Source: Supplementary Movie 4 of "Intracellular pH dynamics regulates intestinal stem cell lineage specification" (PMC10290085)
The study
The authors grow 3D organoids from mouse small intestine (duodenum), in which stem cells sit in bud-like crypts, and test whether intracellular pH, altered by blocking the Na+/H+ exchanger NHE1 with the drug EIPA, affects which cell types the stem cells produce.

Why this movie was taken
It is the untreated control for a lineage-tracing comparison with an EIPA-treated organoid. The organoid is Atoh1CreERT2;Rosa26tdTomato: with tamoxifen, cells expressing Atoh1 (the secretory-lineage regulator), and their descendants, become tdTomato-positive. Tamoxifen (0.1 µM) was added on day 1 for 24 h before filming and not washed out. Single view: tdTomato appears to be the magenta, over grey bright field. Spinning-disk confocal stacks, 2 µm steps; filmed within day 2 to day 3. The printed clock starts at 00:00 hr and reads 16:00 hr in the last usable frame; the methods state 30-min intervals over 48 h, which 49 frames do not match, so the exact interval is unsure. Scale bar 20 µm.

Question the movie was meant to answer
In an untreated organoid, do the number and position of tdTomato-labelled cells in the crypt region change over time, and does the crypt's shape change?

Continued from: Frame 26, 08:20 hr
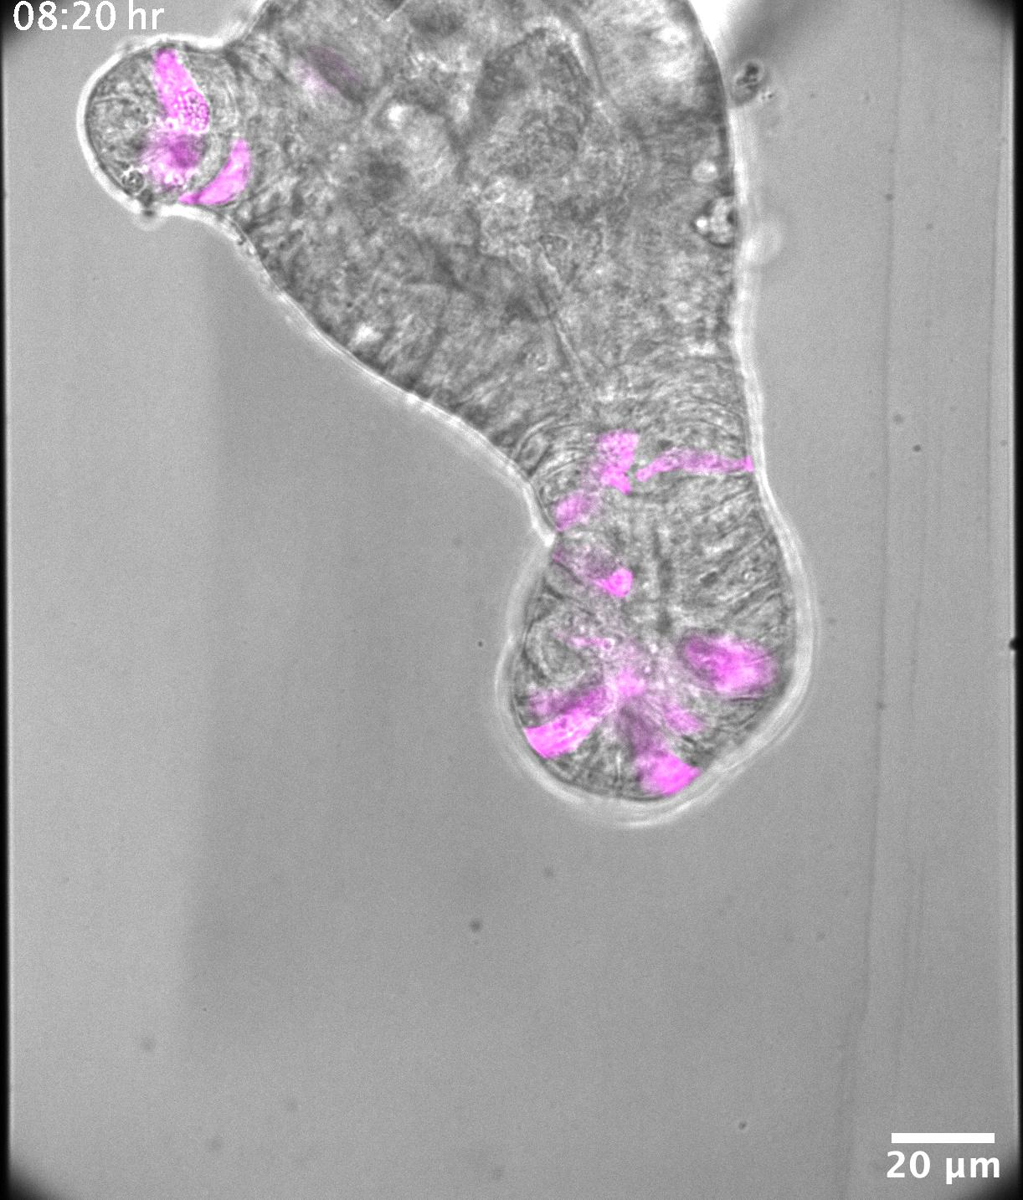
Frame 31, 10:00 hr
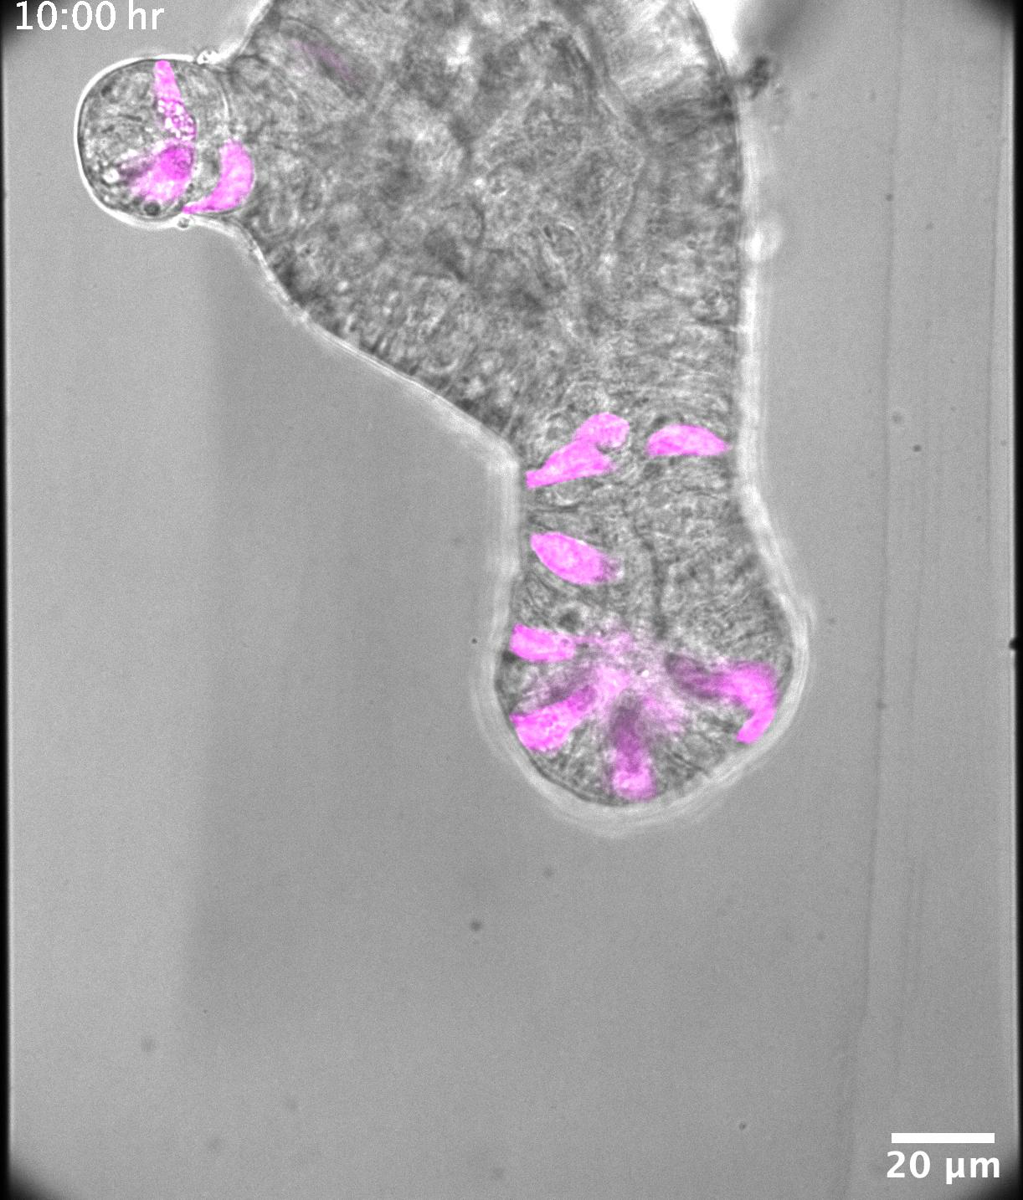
The crypt has released its crease: the left side of the neck opens between 08:40 and 09:20, and by 10:00 its bend has returned about 15 µm toward the body while the base hardly moves. The bulb's shortening was therefore reversible, not progressive constriction. Brief contraction that then relaxed could explain this, as could tissue rotating through the section.

The labelled cell just below the crease drew out a thin basal tail, then became a plump oval as the wall straightened, as if released from squeezing. The lower-left labelled cell that vanished after 07:40 probably returns: a small ring-like apical profile at 09:00 becomes a full-bodied cell by 09:40, so it was likely displaced or out of focus rather than lost.

In the neck, the lower of two stacked labelled profiles reaches the left basal surface by 10:00, while its presumed sister spans to the right. If they are the pair born near 05:00, they have separated across the neck, as about 30% of sister cells do in other intestinal organoids (PMC5702049).

Labelled tissue fills more of the crypt section, from about 8% to 14%, mostly after 09:20. Cells enter abruptly, and the small right-basal cell shows at full length at 09:00 then is gone at 09:20, so focus must contribute. The right flank cell gains a basal hook, possibly a second cell; the presumed Paneth cells stay put.

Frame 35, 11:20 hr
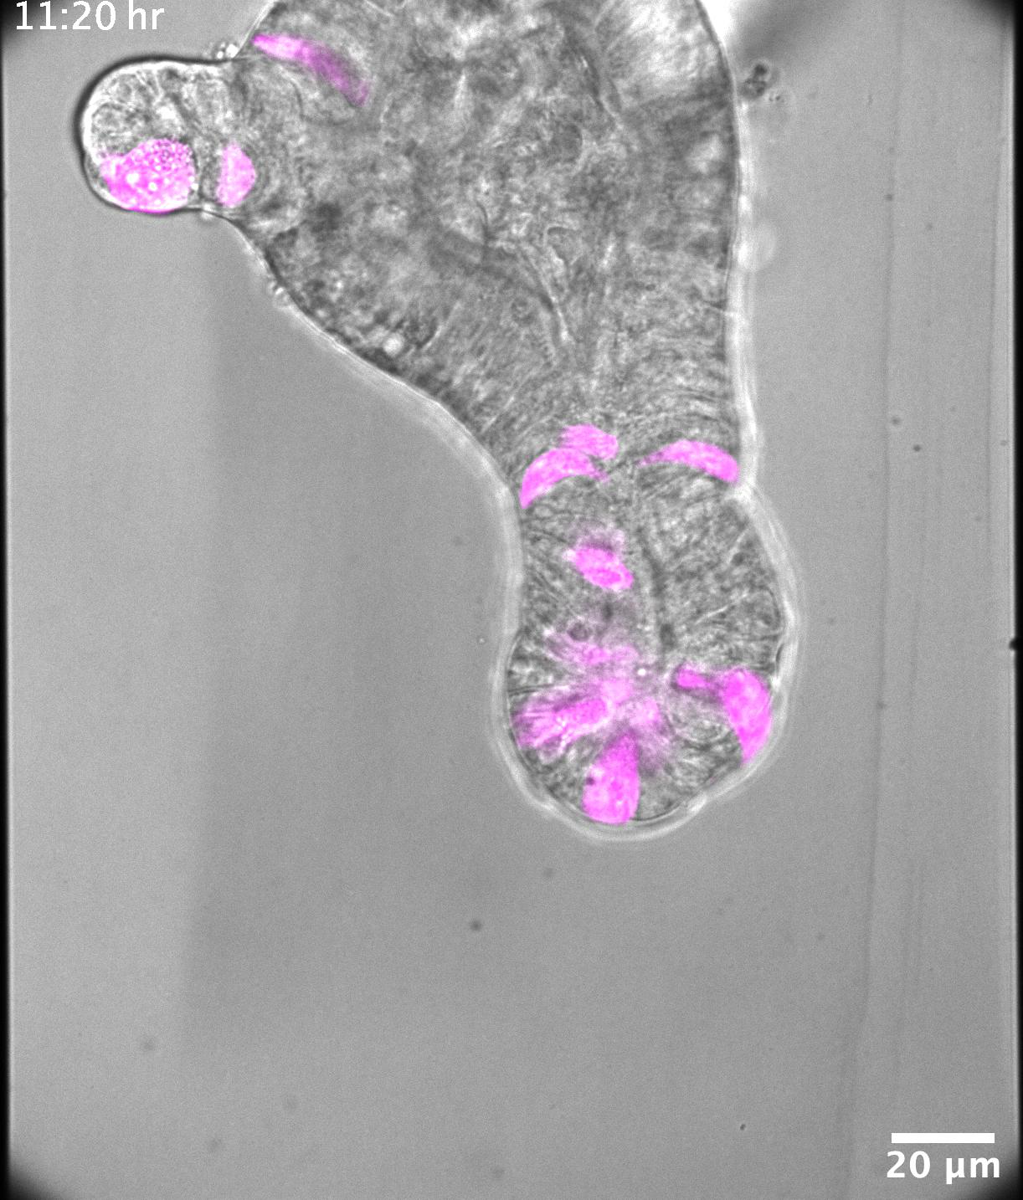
The crypt's right side is now folding inward at the neck. A notch forms there by 11:00 and deepens by 11:20, while the left bend rounds off, so the bulb is marked off again and its base advances only 3–4 µm. Labelled neck cells on both sides bow, with their basal ends drawn toward the bulb. Basal constriction in hinge cells could do this, but the left crease relaxed earlier, so this fold may also be temporary.

The upper left-flank cell's body shifts about 5 µm toward the lumen and shortens. It may be moving apically, as epithelial cells do before mitosis, but it does not divide, and its basal part may have left focus. The lower left-flank cell fades just as a basal wedge brightens, which suggests a focal shift.

The right cell's hook merges into one flask-shaped body, making a second cell less likely. In the smaller bud, a granular, probably Paneth, cell comes into view. Labelled cells have not convincingly increased.

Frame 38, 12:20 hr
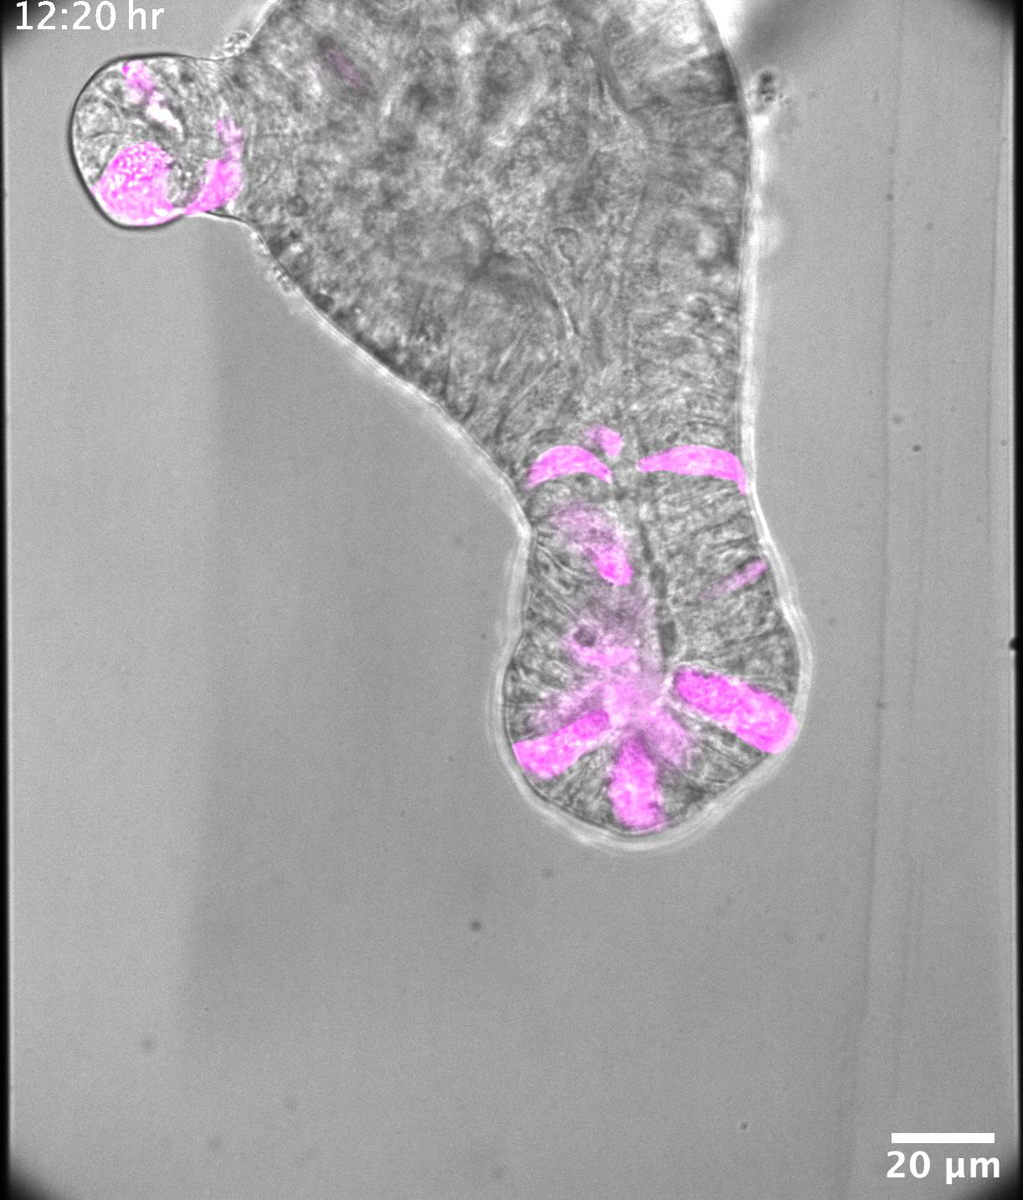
The crypt's right-hand fold relaxes while a sharper crease returns on the left of the neck by 12:20, and the base advances only 1–2 µm. The right fold was thus temporary, as suspected. Uneven contraction around the neck could pass the indentation from side to side, but a tilting bud would look similar.

The right flank cell changes from a flask into a straight, granular column about 25 µm long spanning the wall. Its narrow apical part broadens within 20 minutes, so the flask was probably partly an oblique section, although release from crowding may contribute. Its granules hint at a Paneth cell rather than a progenitor.

Above it, a slender, dim labelled cell appears at 12:20 after a trace near its basal side at 11:40. It could be newly recombined, but a thin slice through an existing cell is likelier. The smaller bud also reveals another labelled profile as its lumen comes into focus. No labelled cell is seen dividing.

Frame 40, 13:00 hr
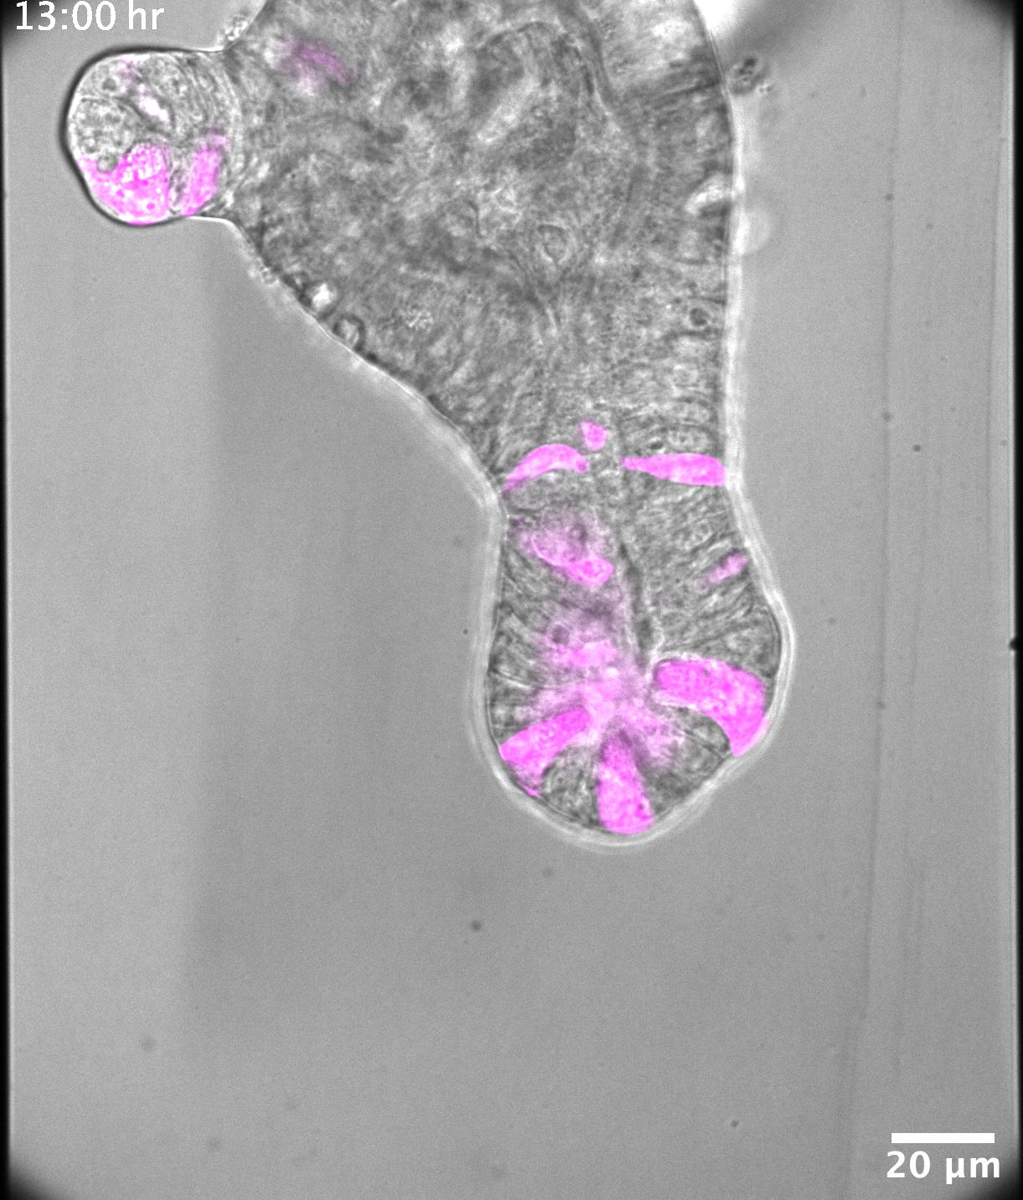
The basal half of the crypt bends its cells while the whole bud drifts about 4–5 µm sideways without lengthening. The right flank cell, a straight column until 12:40, curves by 13:00 so that its basal end hooks toward the crypt base, and the leftmost basal wedge gains a smaller hook the same way. Both seem to wrap around unlabelled neighbours, so these may be widening basally and squeezing them; a tilted section could also curve both. The right cell showed such a hook before, so the bend appears reversible rather than a sign of a second cell.

The left neck crease softens at 12:40 and partly re-forms by 13:00, again arguing against steady constriction. The slender right-hand cell persists but shortens without clearly brightening, giving no support to fresh recombination. The upper left-flank cell now surrounds a paler round area, perhaps a neighbour or a mucin store. Labelled neck and basal cells keep their order, with no division seen.

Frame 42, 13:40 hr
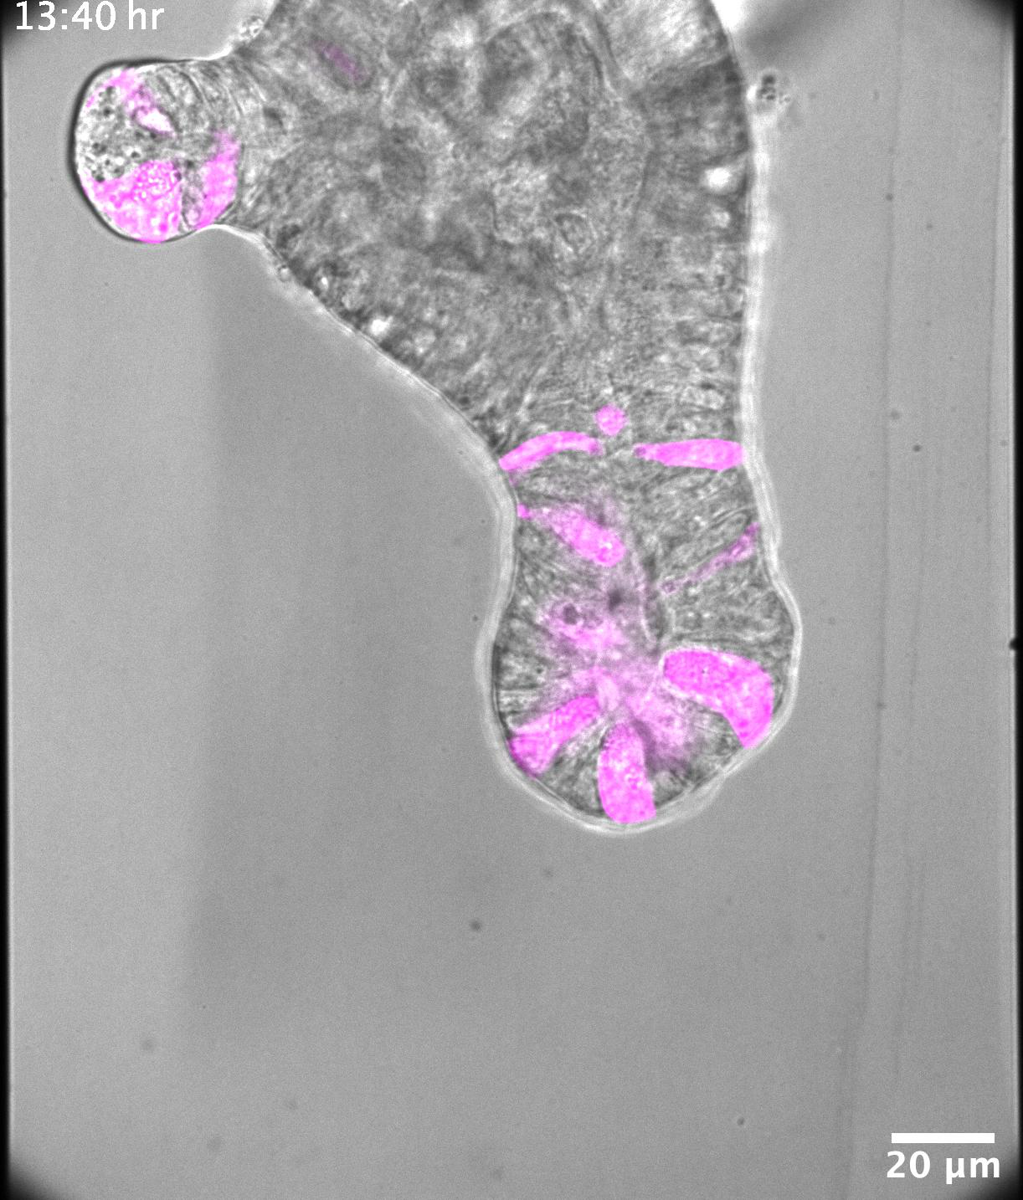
The crypt is indenting again on the right, between neck and bulb, without lengthening. By 13:40 the wall steps inward above the right flank cell, while base and labelled neck cells move together about 3 µm toward the body, so their spacing is unchanged. The smaller bud moves the opposite way, which suggests the organoid is turning or its body contracting rather than the crypt shrinking.

The dim right-hand labelled cell now spans the epithelium: its trace extends toward the lumen at 13:20 and by 13:40 forms a thin strand about 20 µm long. This fits an existing slender cell tilting into the section. Its dimness could also mean recent recombination, but it has not clearly brightened.

The upper left-flank cell resolves into a plump body near the lumen with a thin basal tail, as cells look when their nucleus lies apically. The pale area it surrounded is no longer distinct, so a stable mucin store is less likely. The basal wedges keep their places, and no labelled cell divides.

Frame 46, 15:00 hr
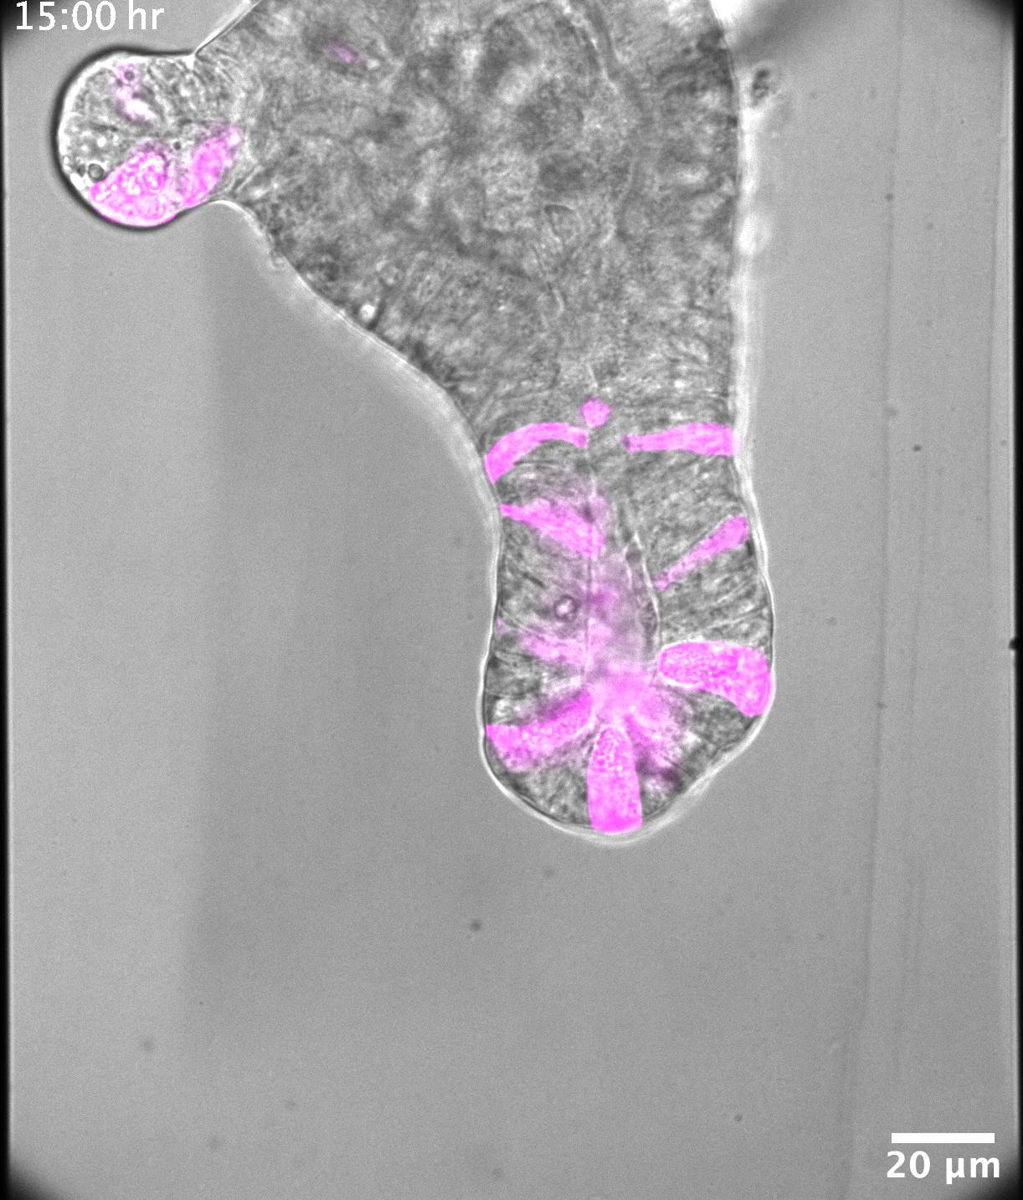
The crypt is becoming a straighter, slightly slimmer tube. By 15:00 the right-hand step has smoothed out, the bulb is about 3 µm narrower, and the distance from labelled neck cells to base is about 3 µm longer. Cells rearranging along the crypt axis could do this, but the apical borders of a slit-like lumen and the outer edge sharpen over the same period, so the section probably also runs closer to the crypt's midline.

The slender right-hand cell climbs from about half to about 85% of the brightness of the labelled neck cells, which stay constant. The largest step, with broadening of its basal part, comes between 14:00 and 14:20 and suits a cell entering focus; the overall rise is also what fresh recombination would give. It is the best candidate here for newly accumulating tdTomato, but one section cannot decide. The right flank cell's hook eases, again reversibly.

In the right flank cell and the central basal wedge, tdTomato-free granules now crowd the end facing the lumen. Paneth cells store antimicrobial granules there, so this strengthens both identities, although the sharper section also helps show them. Diffuse signal converging on the lumen probably comes from other labelled cells out of plane. No labelled cell divides.

